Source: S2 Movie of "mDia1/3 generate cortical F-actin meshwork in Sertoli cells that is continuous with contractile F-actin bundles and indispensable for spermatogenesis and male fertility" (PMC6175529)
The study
The authors compare Sertoli cells, the somatic supporting cells of the seminiferous tubule, from wild-type mice and from mice lacking the formins mDia1 and mDia3, and examine actin filament organisation, actin dynamics and sperm development.

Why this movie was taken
It is part of the description of actin behaviour in living control cells. A primary Sertoli cell from a wild-type adult mouse, with no drug treatment described, was electroporated with LifeAct-EGFP, a probe that binds filamentous actin. It was imaged at 37°C by spinning disk superresolution microscopy (xy resolution about 120 nm), in an area near the cell periphery. Single grey-scale panel, one channel; whether the contrast is inverted is not stated. One image every 2 s; the printed clock runs from 00:00 to 00:14, read as min:s. No scale bar is visible in the frames shown. The file has 10 frames, of which about 8 are distinct.

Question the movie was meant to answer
Do actin filaments near the cortex of a living Sertoli cell change over seconds, and if so where, how and at what rate?

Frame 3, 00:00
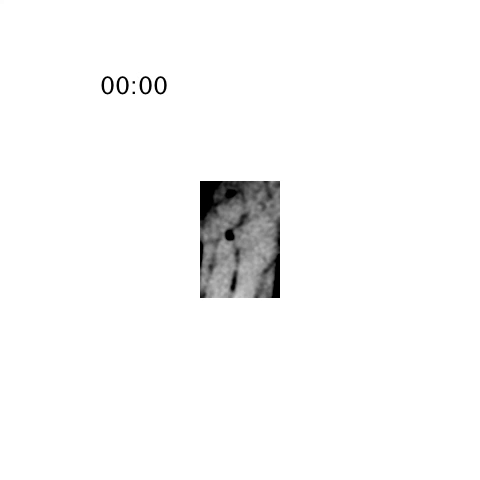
Sertoli cells support developing germ cells in the seminiferous tubule, and their cortical actin helps hold both neighbouring cells and spermatids in place. Actin in such a cortex generally turns over constantly. Nucleators start filaments, and formins such as mDia1 and mDia3 nucleate them and elongate their barbed ends. Cofilin severs filaments, crosslinkers bundle them, and myosin II pulls on them. In fibroblasts, mDia1 and mDia3 build much of the linear cortical actin (PMC11524191). This wild-type cell still has both formins, so it gives the baseline for asking whether peripheral filaments grow, shrink, move or stay put over seconds.

At this moment the peripheral actin is unevenly organised. The display is almost certainly inverted, dark meaning LifeAct-bound F-actin: in the companion movie of the same cell type, probe and microscope, bundles and compact foci are dark and cell-free space is white. On that reading, a long, interrupted bundle runs through the middle of the region, an oblique segment leads to a compact round actin focus, and a second, irregular focus lies further along. Very dense actin flanks both sides, probably thick bundles, while the mottled area between may hold finer filaments that are not resolved over probe background. One frame shows arrangement only; it cannot reveal assembly, flow or which formin built any filament.

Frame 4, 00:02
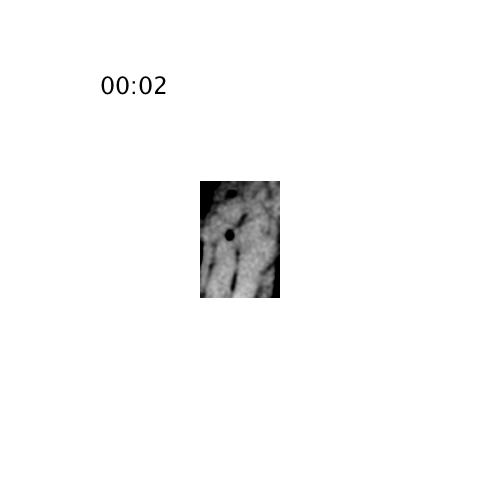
Over these 2 s the main peripheral actin structures hold their positions, while a small amount of F-actin appears beside one flank. The compact round focus, the interrupted long bundle beside it and the dense flanking bundles stay in place, arguing against bulk cortical flow or a large myosin-driven contraction on this timescale. Near the flank on the far side of the long bundle from the nearer margin, a short patch of the sheet gains LifeAct signal. It is about one and a half times as long as the focus is wide, and could be the start of a new strand, filaments arriving from the neighbouring thick bundle, or actin entering the focal plane. It is faint, and one interval cannot separate these.

The oblique segment looks slightly sharper and its link to the round focus slightly fainter, but both changes are close to flicker.

In other cells, single mDia1 molecules ride growing barbed ends at about 2 µm/s, so 2 s is long enough for formin-driven growth to become visible. Stable bundles could still exchange filaments without changing outline.

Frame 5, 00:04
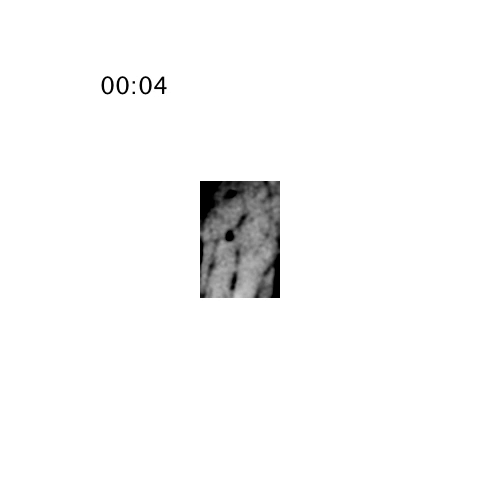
The new F-actin near the far flank appears to be lengthening into the sheet as a thin, faint strand. Its leading end has advanced by about twice the width of the round focus in 2 s, heading obliquely toward the long bundle, which it has not reached. Filament elongation from a moving end is the simplest explanation, with sliding of an existing filament, or a tilted filament coming into focus, as alternatives. The strand is only modestly above the mottled background, so its exact end is uncertain.

If the narrowest strands in this cortex are about as wide as the 120 nm resolution limit, the advance is very roughly 0.3 µm/s. That is slower than reported formin-driven elongation in other cells, so formins could account for it, but nothing here identifies them.

The older framework is steady. The round focus, the oblique segment and the long bundle keep their places and lengths, and the slightly beaded look of the bundle's lower part is near flicker. Crosslinking or attachment to the membrane probably holds these thicker structures while finer filaments change between them.

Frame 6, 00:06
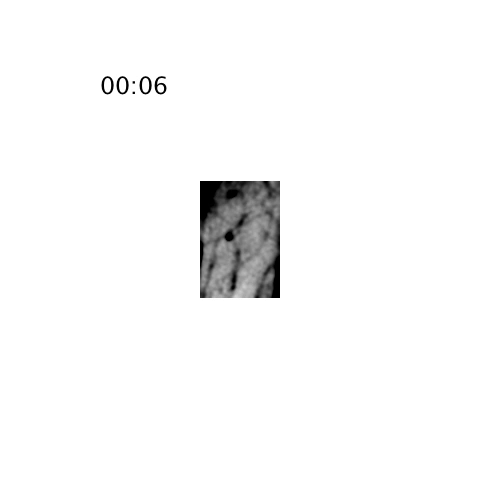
A thin actin strand now crosses the sheet: within this interval its leading end runs on to the long bundle, crosses it, and enters the band on the other side. The advance is about four times the width of the round focus in 2 s, or very roughly 0.5 µm/s if the finest strands are near the 120 nm resolution limit. A fairly straight line of LifeAct signal lengthening in one direction over successive intervals fits fast filament assembly, probably at a barbed end. A filament sliding, or tilting into focus, is less likely because the other structures neither move nor change sharpness together, but it is not excluded. One faint strand may be a single filament or a few together.

Where the strand crosses the long bundle, the bundle's former gap between its upper spot and lower part fills in, so the new actin bridges two older pieces. A faint dark spot also appears in the band ahead of the strand, possibly a first sign of a new actin focus.

The round focus, oblique segment and flanking bundles stay anchored through 6 s, so assembly is happening within a fixed framework rather than with flow. LifeAct cannot show whether mDia1, mDia3 or another elongator drives it.

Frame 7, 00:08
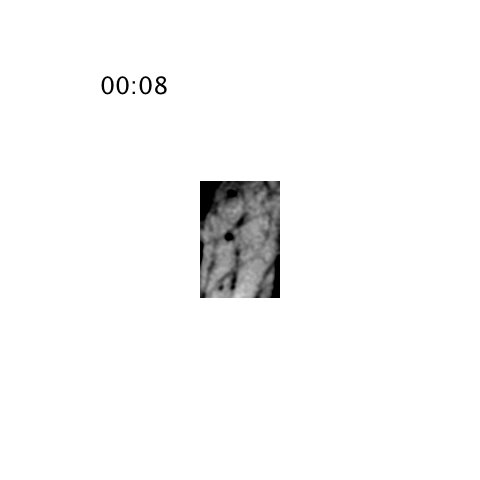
The new actin strand continues into the band beyond the long bundle and becomes denser there, while a compact actin focus forms beside its leading part. At 00:06 the strand was only faint on this side; now it is a clear oblique line branching from the lower part of the long bundle. The increase could come from continued elongation, from further filaments joining along the first one, or from crosslinkers gathering LifeAct-labelled actin into a thin bundle.

The small focus sits where there was only a faint spot 2 s earlier and is now almost as dark as the older foci. Local nucleation, for example by the Arp2/3 complex at an endocytic site, could make such a spot, as could filaments converging; no marker here separates these. The focus lies slightly off the strand, so the strand need not have produced it.

The strand's earlier part, across the broad sheet toward the far flank, is still visible as a fine, slightly curved line, so the filament path is continuous across the long bundle. The round focus and long bundle stay put, which again argues for local assembly rather than cortical flow. The oblique segment looks slightly wider, but that is near flicker.

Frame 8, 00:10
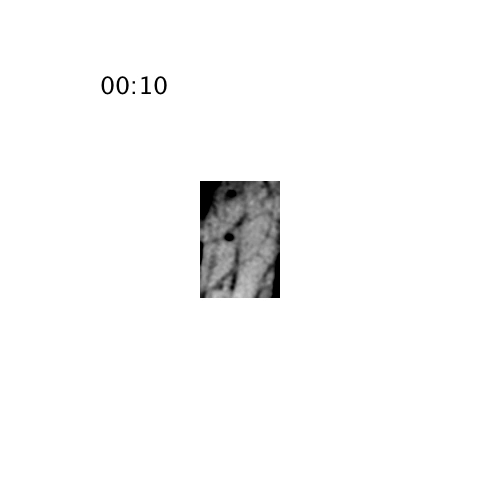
The actin strand has extended further across the band toward the nearer margin, so its growth continues, and the part beyond the long bundle is now at its densest. Its leading end reaches the far side of the band, and over the whole movie so far the strand spans about nine widths of the round focus. Thickening of the part built earlier suggests that more filaments have joined it or that crosslinkers have drawn neighbours in, since a single filament would not become denser after its end has passed.

The small focus next to the strand has spread into a less regular, branched shape that joins the strand's end. This suggests that actin is being redistributed between focus and strand, although the two may only overlap at this resolution.

Beside the main round focus, the upper part of the long bundle has changed from a dark spot with faint stretches to a more even, thin line, so filaments there may have shifted or spread along it. The oblique segment has thinned again, so its widening at 00:08 was probably fluctuation. The main focus and bundles stay anchored, leaving the large framework stable over 10 s while a new strand assembles within a few seconds.

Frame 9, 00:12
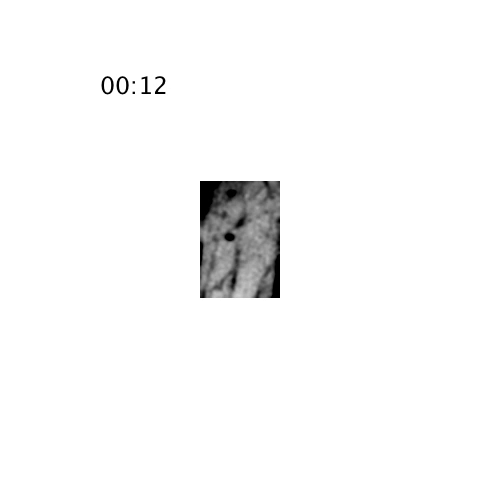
The peripheral actin begins to concentrate at a new site, a small blurred spot between the main round focus and the more distant one, while the new strand stops visibly advancing. The spot is now well above the local mottling. Local nucleation, or filaments gathering by crosslinking, could start such a focus, and an actin-coated vesicle moving into the imaged layer could look similar.

The small focus beside the strand's end has faded, having been nearly as dark as the older foci at 00:08, so it was built and largely lost within about 4 to 6 s. Filament disassembly, dispersal or movement out of the focal layer could explain this. The strand itself persists but is slightly weaker, so the two do not share one fate. The long bundle remains connected where the strand crosses it.

The fine line across the broad sheet has become hard to follow, which could mean partial disassembly or only flicker near the detection limit. The oblique segment is shorter and wider again, so its outline probably fluctuates. The main round focus and thick bundles remain fixed through 12 s, still arguing against bulk flow. Small foci therefore appear to turn over faster than the framework here.

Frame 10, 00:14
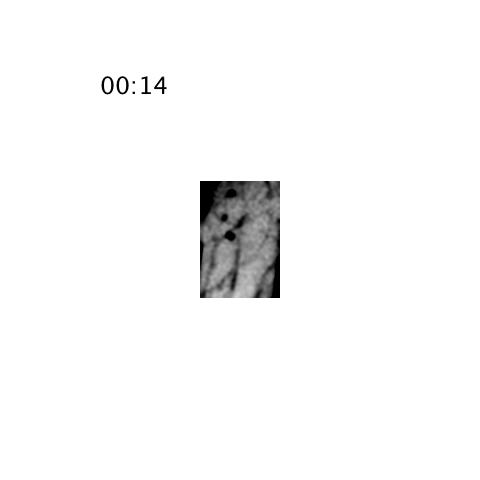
The peripheral actin completes a second new focus: the blurred spot seen at 00:12 is now small, round, sharply bounded and as dark as the older foci. It has more than doubled in area in 2 s while staying nearly in place, which favours actin accumulating locally over a focus migrating in from elsewhere in the sheet. Local nucleation at the membrane would explain this, perhaps at an endocytic site or adhesion. A vesicle carrying an actin coat could also rise into the imaged layer, and no membrane or adhesion marker tests this.

The main round focus has gained signal on the side facing the oblique segment and now looks angular, and a faint strand from it toward the nearer margin is clearer. These may be filaments connecting neighbouring actin structures, although several sharpening together could partly reflect focus.

The strand that crossed the sheet is still present beyond the long bundle and is no longer lengthening within view. Over 14 s, this wild-type cortex keeps a stable framework of thick bundles and a main focus, while a long thin strand is added within about 8 to 10 s and small foci form within 2 to 4 s. Neither filament turnover nor formin involvement can be read from this.

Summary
Sertoli cells use cortical actin to support their junctions with neighbours and germ cells. In such cortices, nucleators and formins generally assemble filaments, cofilin severs them, and crosslinkers and myosin II organise them. This wild-type cell combines a stable peripheral framework with fast local assembly. The image is almost certainly inverted, so dark structures are LifeAct-labelled F-actin, as they are in the companion movie of the same cell type and probe.

From 00:00 to 00:14, dense flanking bundles, a long interrupted bundle and a round actin focus hardly move, so there is no obvious bulk flow or contraction. Within this framework a thin actin strand lengthens in one direction. It starts near one flank at 00:02, reaches into the sheet by 00:04, crosses the long bundle by 00:06, and thickens and spans the next band by 00:10. It then persists without visible advance. A small focus forms beside the strand at 00:08 and fades by 00:12. A second focus begins at 00:12 and is compact and dark at 00:14.

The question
The movie answers it largely yes: peripheral actin changes over seconds, locally, in a fixed framework. The best evidence is the strand, whose front advances in order along one path from 00:02 to 00:10, and the two foci that form within 2 to 4 s.

Elongation of filaments is the simplest explanation for the strand, although filament ends are not resolved and sliding or tilting into focus is not excluded. The front advances about two widths of the round focus between 00:02 and 00:04 and about four between 00:04 and 00:06. There is no scale bar. If the strand is near the stated 120 nm resolution limit, these are very roughly 0.3 and 0.5 µm/s, and more if the strand is wider than that limit. This is an apparent rate for one faint strand, not a turnover rate. One control cell cannot show what mDia1 or mDia3 contributes.

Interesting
1. A strand crosses the sheet and an existing bundle in a few seconds and persists, so new filaments may link older bundles into one network. Confidence is moderate that it lengthens directionally, low on mechanism. Imaging labelled mDia3 or mDia1 with LifeAct, at faster frame rates, would show whether a formin rides the leading end, and repeating it in mDia1/3-deficient cells would test the need for it.

2. The part of the strand beyond the long bundle becomes denser after its front has passed. Filaments may join or be crosslinked along the first one, making a bundle. Confidence is moderate that it thickens, low on cause. A labelled crosslinker such as alpha-actinin, with or without myosin II inhibition, could separate these.

3. Small foci appear within 2 to 4 s, and one fades within another 4 s, while the main focus lasts throughout. They may be short-lived nucleation or endocytic sites, with the main focus a more stable adhesion or membrane-linked structure. Confidence is high that they form and that one fades, low on identity. Imaging clathrin, Arp2/3 and an adhesion marker with LifeAct, in z-stacks, would test this and check for movement through the focal plane.

